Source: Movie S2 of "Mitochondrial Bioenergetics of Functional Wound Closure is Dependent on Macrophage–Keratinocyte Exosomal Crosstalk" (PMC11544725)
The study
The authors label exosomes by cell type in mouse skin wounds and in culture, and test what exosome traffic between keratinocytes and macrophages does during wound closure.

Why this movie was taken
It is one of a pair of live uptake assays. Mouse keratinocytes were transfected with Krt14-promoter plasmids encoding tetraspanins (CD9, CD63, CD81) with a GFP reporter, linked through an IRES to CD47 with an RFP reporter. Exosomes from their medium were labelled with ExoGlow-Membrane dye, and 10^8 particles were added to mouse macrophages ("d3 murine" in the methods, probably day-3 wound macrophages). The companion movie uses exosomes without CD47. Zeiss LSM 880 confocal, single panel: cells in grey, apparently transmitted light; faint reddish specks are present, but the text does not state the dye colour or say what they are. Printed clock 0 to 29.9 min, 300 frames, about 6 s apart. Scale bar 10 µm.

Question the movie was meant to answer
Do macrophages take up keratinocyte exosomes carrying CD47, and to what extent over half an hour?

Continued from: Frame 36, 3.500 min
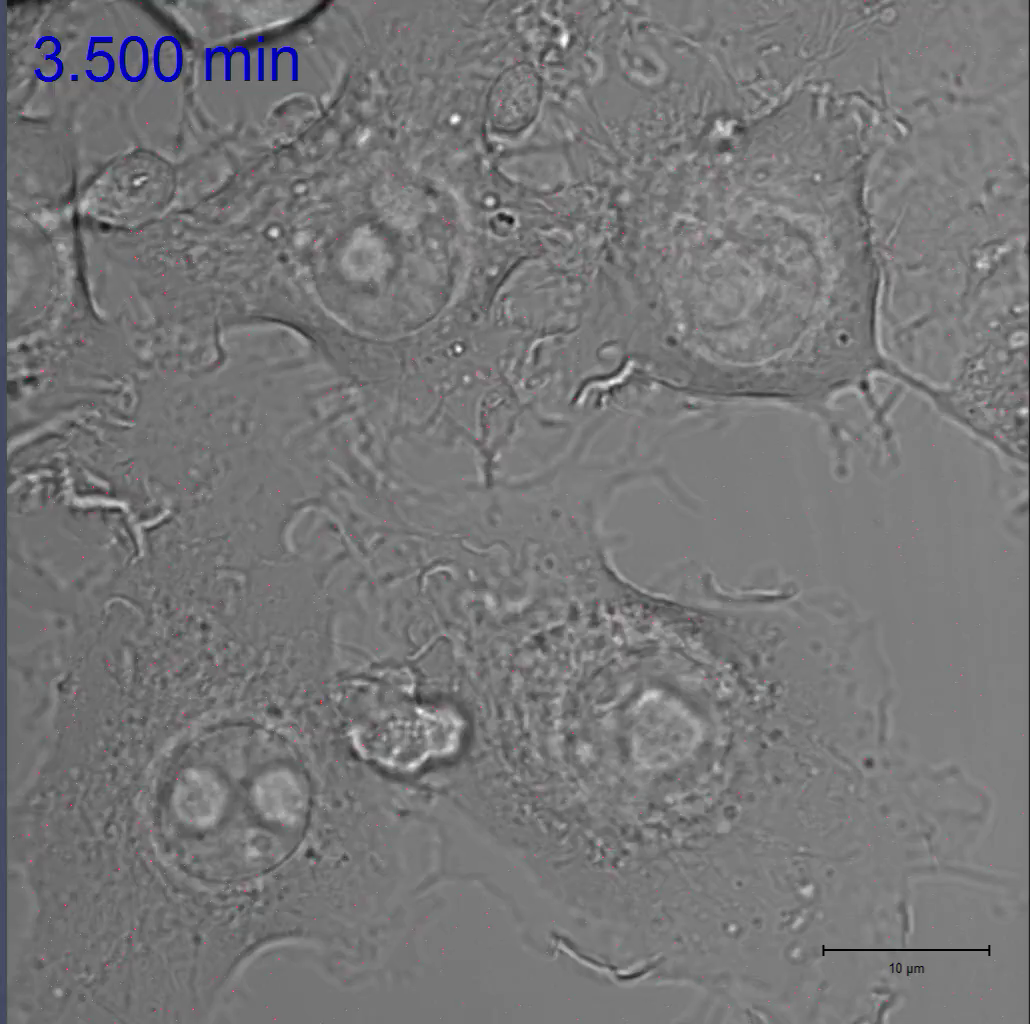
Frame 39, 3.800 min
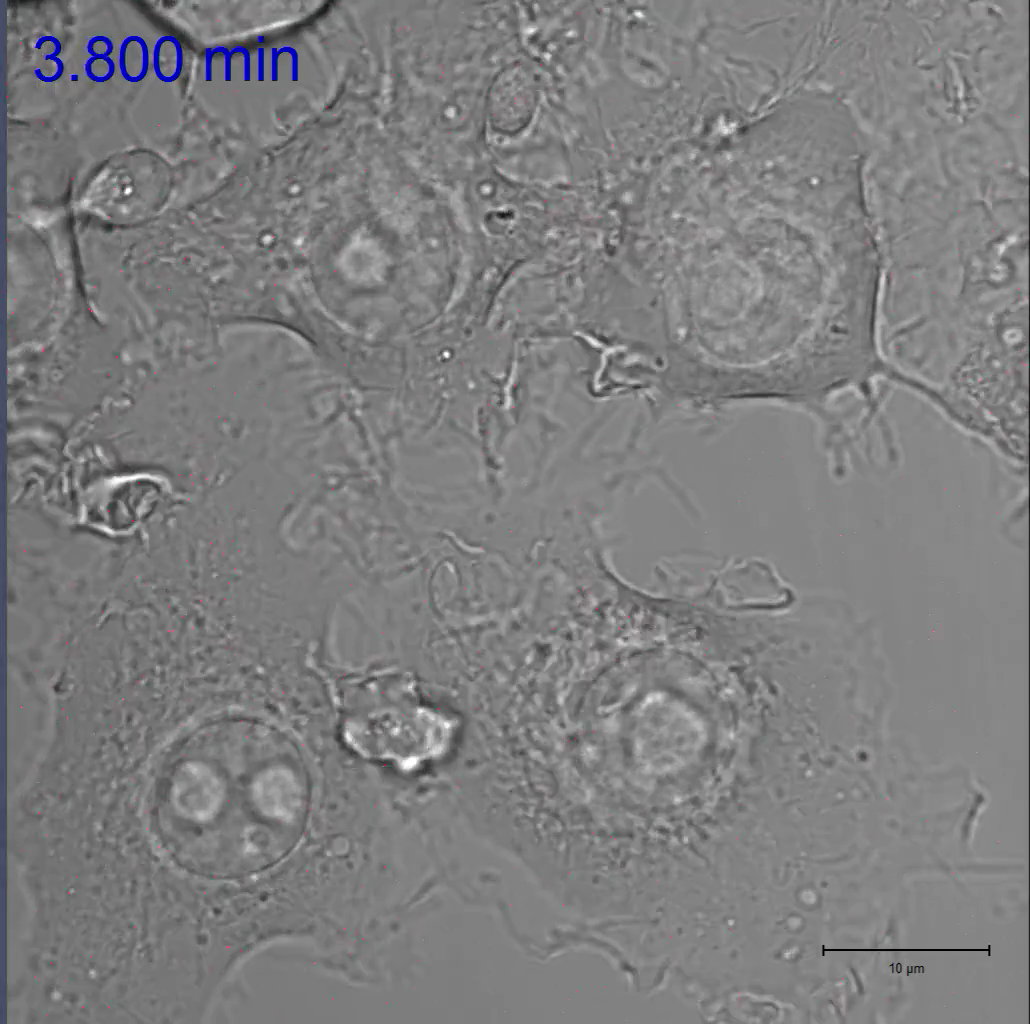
The macrophages are curling linear ruffles into closed loops, the shape from which macropinosomes can form. In the cell at the field's edge below the upper cell, a long, forked fold gains a second ridge by 3.6 min. The two meet by 3.7 min around an oval about 5 µm across, with smaller folds inside by 3.8 min. This is the best macropinocytic-cup candidate so far, probably built by Rac-driven actin around a membrane patch rich in PI3K lipids, but it has not been seen to seal or move inward. The ruffle at the angular cell's corner also folds into an angular loop, and the lamella's upper ridge opens into a flat one, while its lower-margin fold flattens.

The ruffled body between the lower cells sends out a thin process by 3.7 min, supporting its identity as an active cell or protrusion.

Specks stay sparse and do not gather in the new loops, so uptake remains unproven.

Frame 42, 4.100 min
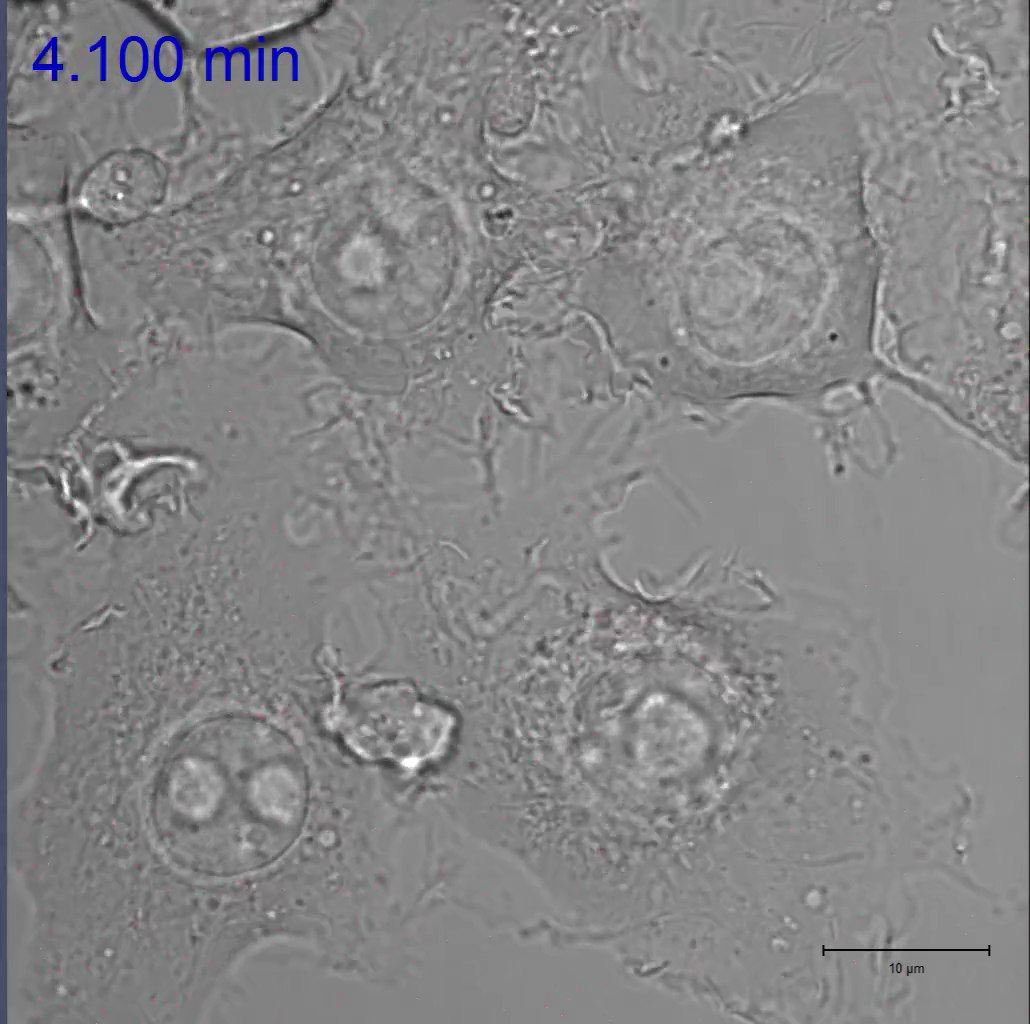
The macrophages are reopening the loops they had just formed, so these ruffles look more like transient probes than completed cups. In the cell at the field's edge, the oval's lower rim breaks by 4.0 min. By 4.1 min only a hooked ridge remains, with finger-like folds inside, so the best macropinocytic-cup candidate now weakens; a smaller vesicle could still have pinched off unseen. Actin probably disassembled along part of the rim before the membrane could fuse. The lamella's flat loop splits into spiky folds, and the angular cell's corner loop gives way to a long, wavy ridge toward the upper cell.

The process from the body between the lower cells curls at its tip into a small knob by 4.1 min, while the body looks broader and less refractile, probably as its cortex relaxes.

Specks remain steady around the lower left nucleus and at the upper cell's granule, but have become scarce around the lower right nucleus. Signal that is constant or falling is not what accumulating exosomes should give, so uptake is still unproven.

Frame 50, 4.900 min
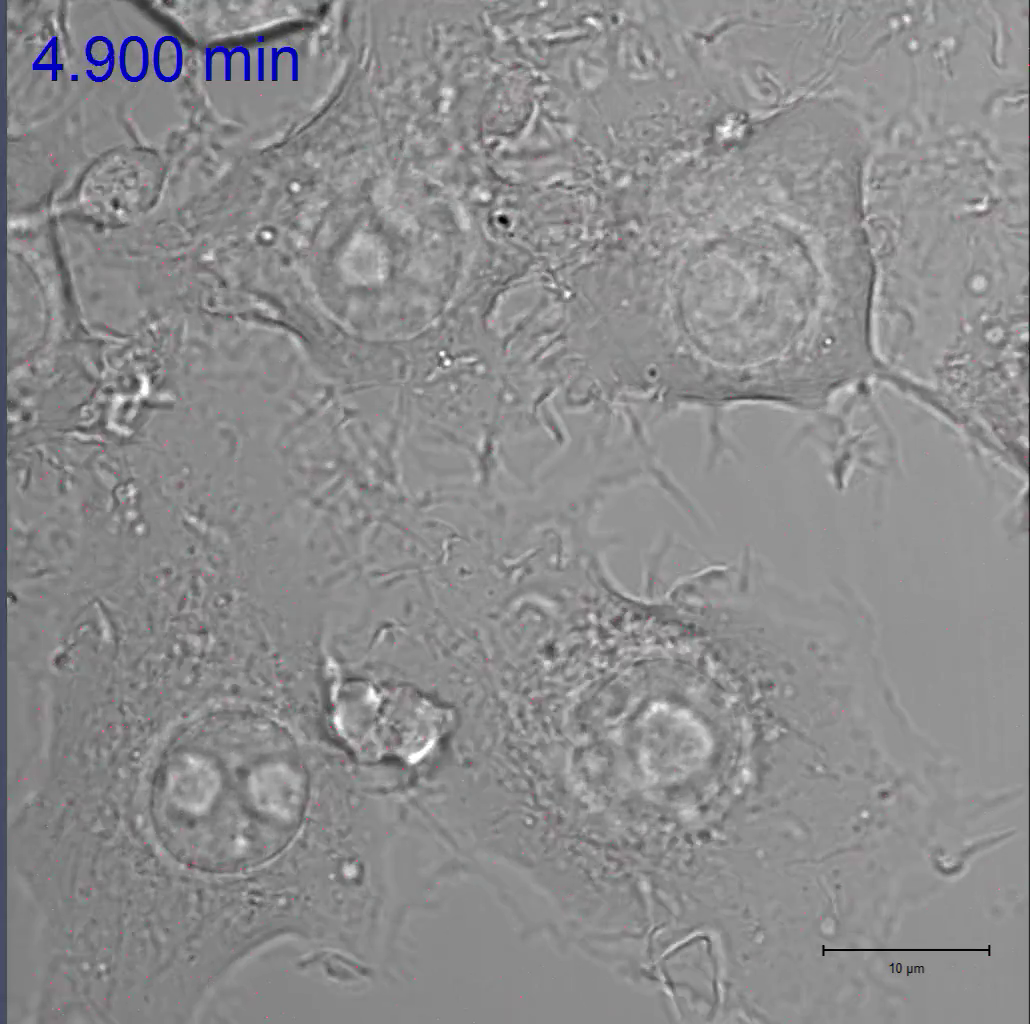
The macrophages are passing ruffling along their margins, with new folds rising next to ones that collapse. In the cell at the field's edge, the hooked fold holds until about 4.4 min. By then a ladder of short ridges has spread along the margin toward the upper cell, and the old fold shortens and breaks up by 4.8 min. By 4.9 min the tall folds stand about 5 µm away, a pace that fits a laterally spreading actin wave, probably with Arp2/3 activity rising ahead and disassembly behind. A few small, rounded bodies remain at the old site; they could be macropinosomes, but membrane remnants fit equally well.

The upper cell's smooth concave edge, quiet until now, gains a narrow looped ruffle from about 4.5 min. On the broad lamella's lower margin, a curved fold at 4.8 min becomes a closed angular loop by 4.9 min, a new but unsealed cup candidate. The body between the lower cells turns two-lobed again, supporting reversible contraction.

The lower right nucleus has now travelled almost 4 µm toward its broad lamella, so the cell is probably shifting its bulk that way.

Specks do not collect at the new folds or loop, so uptake remains unproven.

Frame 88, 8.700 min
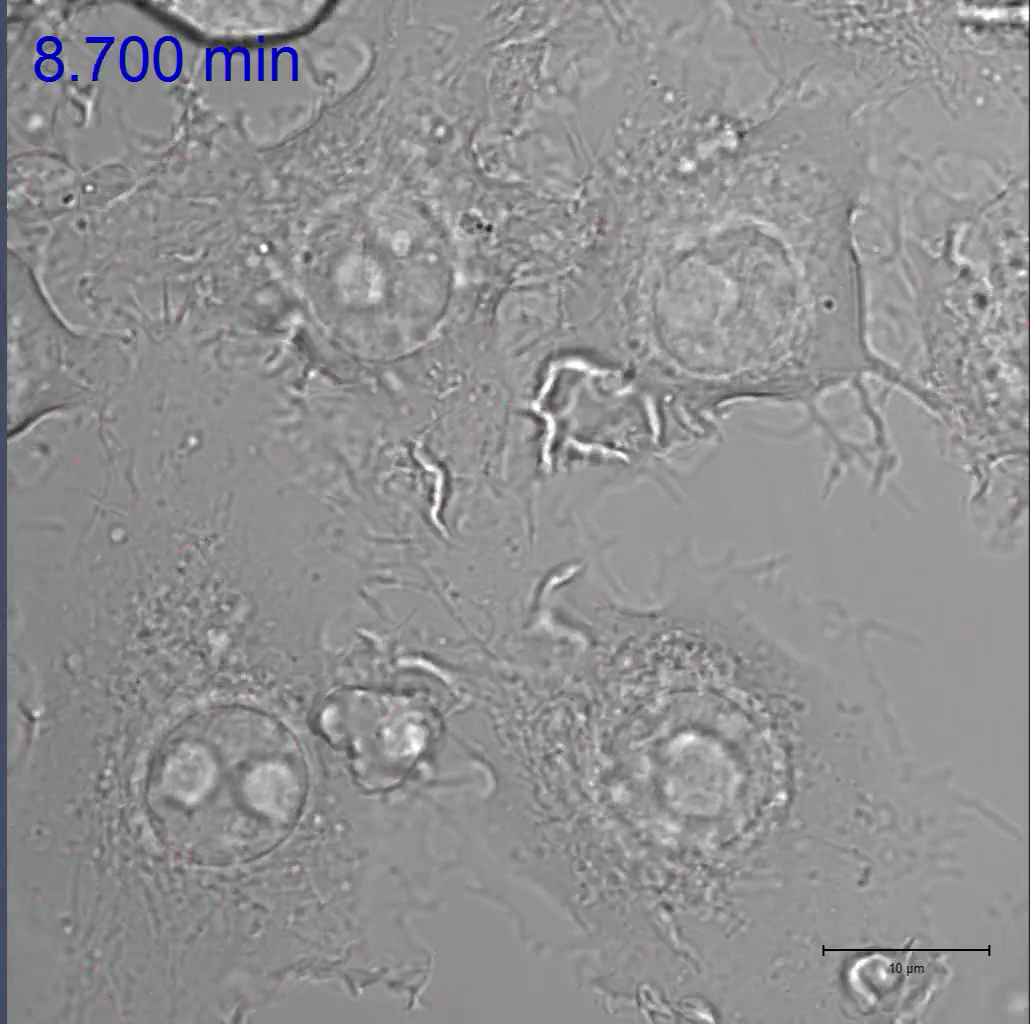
The macrophages are concentrating ruffling into a few tall folds while cell bodies shift and thin lamellae occupy former gaps. At the junction of the upper and angular cells, a fold appearing by 5.5 min hooks, branches into loops by 7.4 min, then opens into a broken ring about 7 µm wide. Sustained local Rac–Arp2/3 activity probably feeds it. Near the lower right nucleus, folds repeatedly rebuild, fitting a recurrently excitable actin network. The lamella's angular loop shrinks to a small ring by 5.5 min, then gives way to long folds; a seal is possible but unseen.

The body between the lower cells extends and retracts smooth, rounded bulges, which resemble blebs driven by cortical contraction. The lower right nucleus moves another 2.4 µm toward its lamella, about 6 µm since the start, and the angular cell's nucleus reaches about 4 µm of travel toward the upper cell. The lower left nucleus barely moves in this interval, which favours real displacement over stage drift.

Specks stay sparse, without accumulation at active ruffles or cell margins, and have almost vanished around the lower right and angular nuclei. Uptake remains unproven, and the missing signal alone cannot show that CD47 blocks it.

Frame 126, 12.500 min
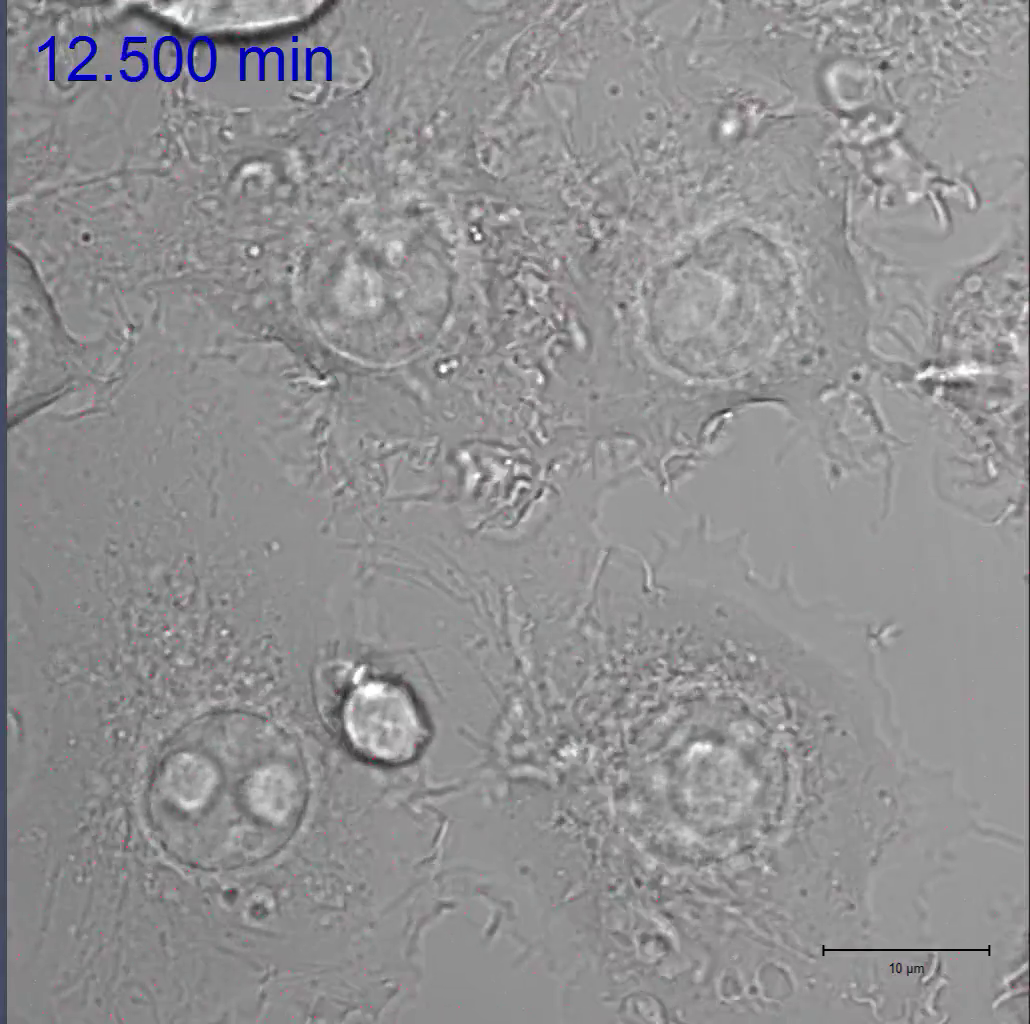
The macrophages now give the strongest evidence yet for macropinocytosis, because ruffles at two margins travel inward and rounded, vesicle-like rings appear where they go. In the lower left cell, folds at its lower edge at 10-10.6 min lie about 4 µm closer to the nucleus by 11.2 min, and two rings about 1-2 µm wide sit below the nucleus at 12.5 min. The lower right cell does the same: a tall fold moves inward by 11.9 min, leaving several rings. Actin-driven cups probably closed there, though sealing was not seen and refocusing onto existing vesicles remains possible.

At the junction, the broken ring collapses by 9.3 min, and ruffling shifts along the upper cell's margin, ending in a compact tangle by 12.5 min.

The blebbing body contracts after 10 min into a smooth, refractile sphere about 5 µm wide, with small blebs on one side. Cortical contraction or early death could explain this.

Specks do not collect in the rings, so even if these cells are drinking fluid, exosome uptake is unproven.

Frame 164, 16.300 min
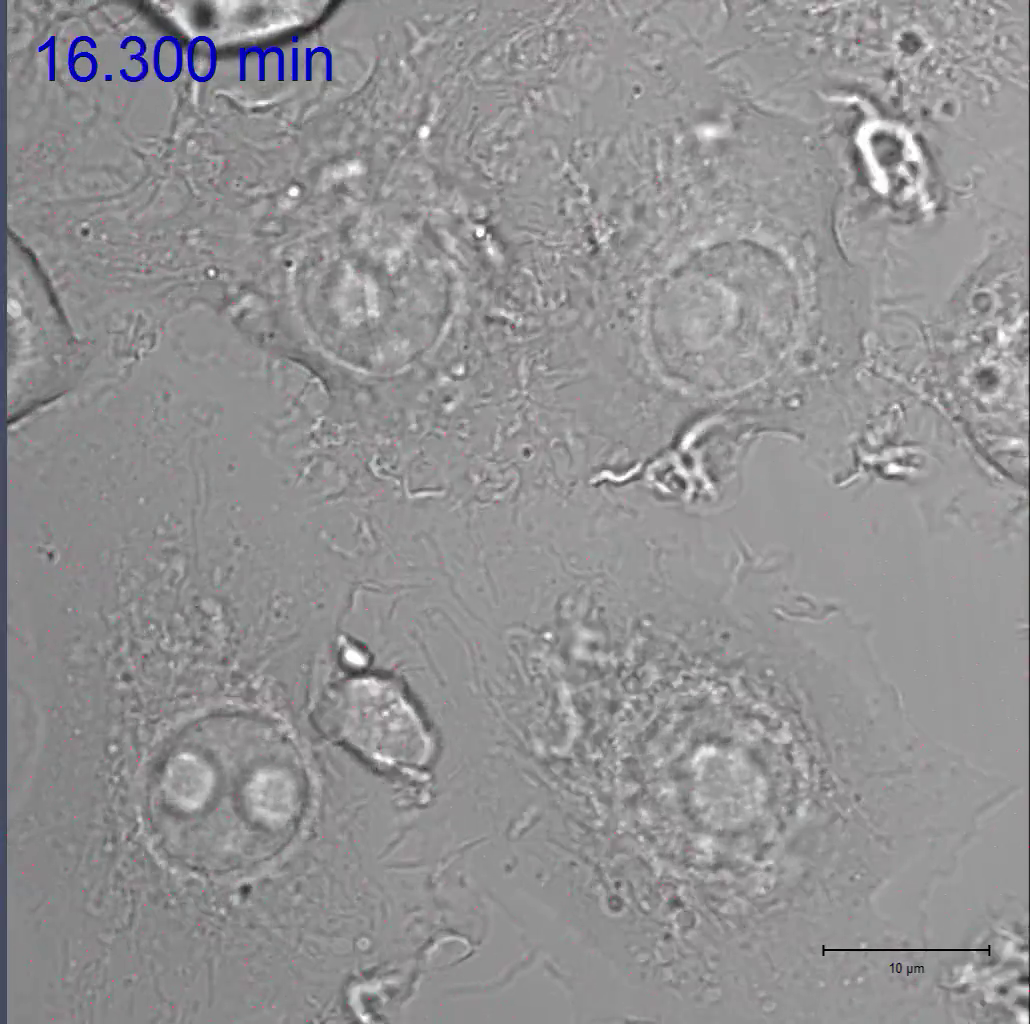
The macrophages keep forming cups, and in the cell at the field's right edge macropinocytosis gains support. Its tall ruffles persist until about 14 min; by 14.4 min a dark, round vesicle about 1-2 µm wide sits near their site and stays through 16.3 min, while the margin beside it smooths. Cup closure would explain this, although sealing was not seen and the collapsing folds could have uncovered an older vesicle.

The angular cell's taut concave edge lifts into a tall sheet by about 14 min, then bunches into a tangle. Above it, a spread, branched fold curls into a ring about 4 by 5 µm, another unsealed cup.

Between the lower cells, the sphere and the lower right cell reach for each other: a thin process and then a blunt bulge from the body meet a straight fold from the neighbour, touch at 14.4 min and part within about 6 s. The body then elongates and regains ruffled ends. That reversal corrects my suggestion of early death and favours reversible cortical contraction.

A dark granule about 1 µm wide appears by about 13 min near the lower left cell's outer margin and carries specks in most frames, several times above its surroundings. It could hold exosomes or be autofluorescent. Specks do not accumulate in the new vesicle or folds, so general uptake remains unproven.

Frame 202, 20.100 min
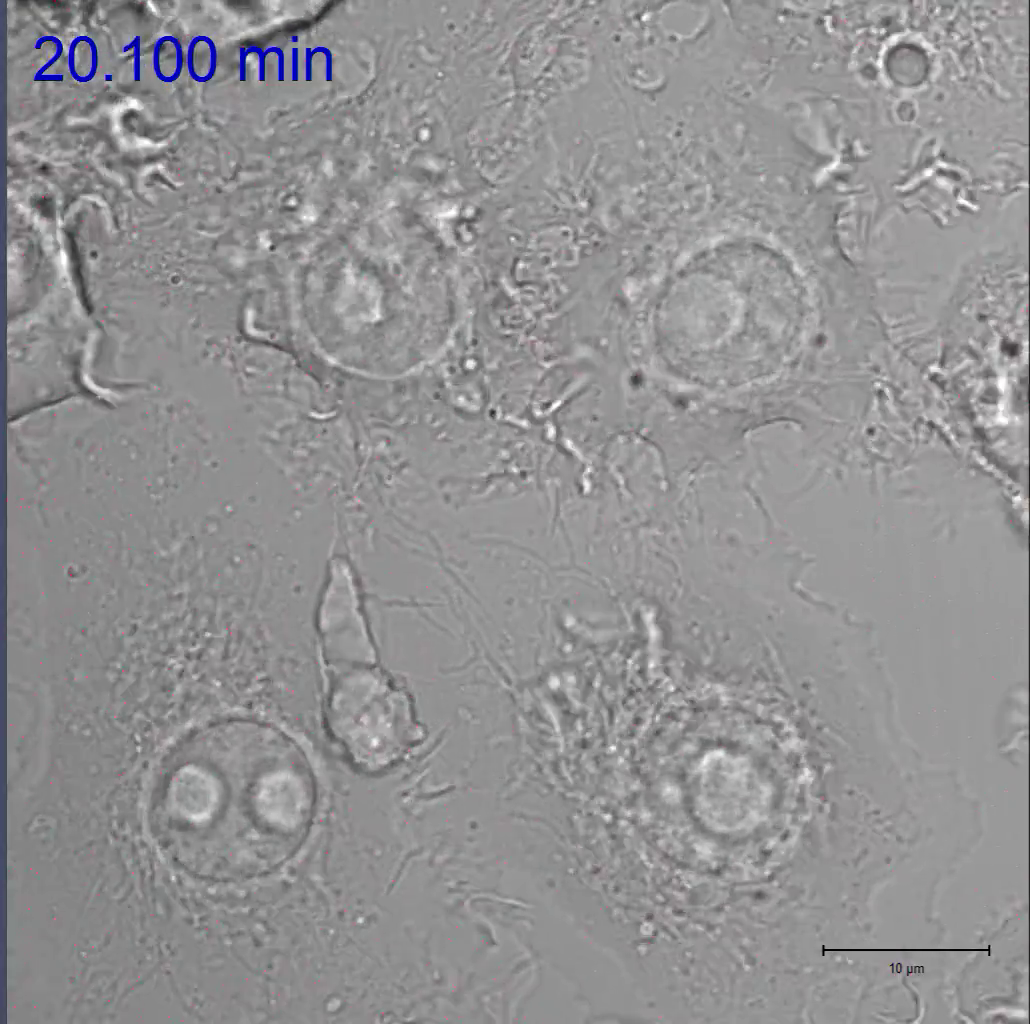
The macrophages now give the movie's clearest macropinocytosis sequence. Above the angular cell, the 4-by-5 µm ring flagged earlier encloses two or more rounded compartments by 16.6-16.8 min, and these shift inward as the folds around them collapse. By 17.1 min smooth vesicles, the largest nearly 3 µm wide, lie where the ring withdrew. The largest rounds up to about 3.2 µm by 18.3 min while a smaller one beside it shrinks, so the two may have fused. It then narrows to about 2.8 µm by 20.1 min and moves nearly 2 µm farther from the margin, as maturing macropinosomes do when they lose fluid and membrane. The exact moment of sealing is not resolved, but the continuity from ring to vesicle makes an older, merely uncovered vesicle unlikely.

The body between the lower cells extends a tapered process toward the upper cell, about 11-13 µm long near 18.8 min, then retracts about half of it, probably as actomyosin pulls against adhesion at the tip. The left-edge cell, smooth until about 17 min, starts vigorous ruffling.

No specks gather in the large vesicle. If 10^8 exosomes were spread through roughly 1 ml, fluid drinking would rarely capture even one, so its emptiness says little about CD47. The speck-bearing granule near the lower left cell's outer margin persists without brightening.

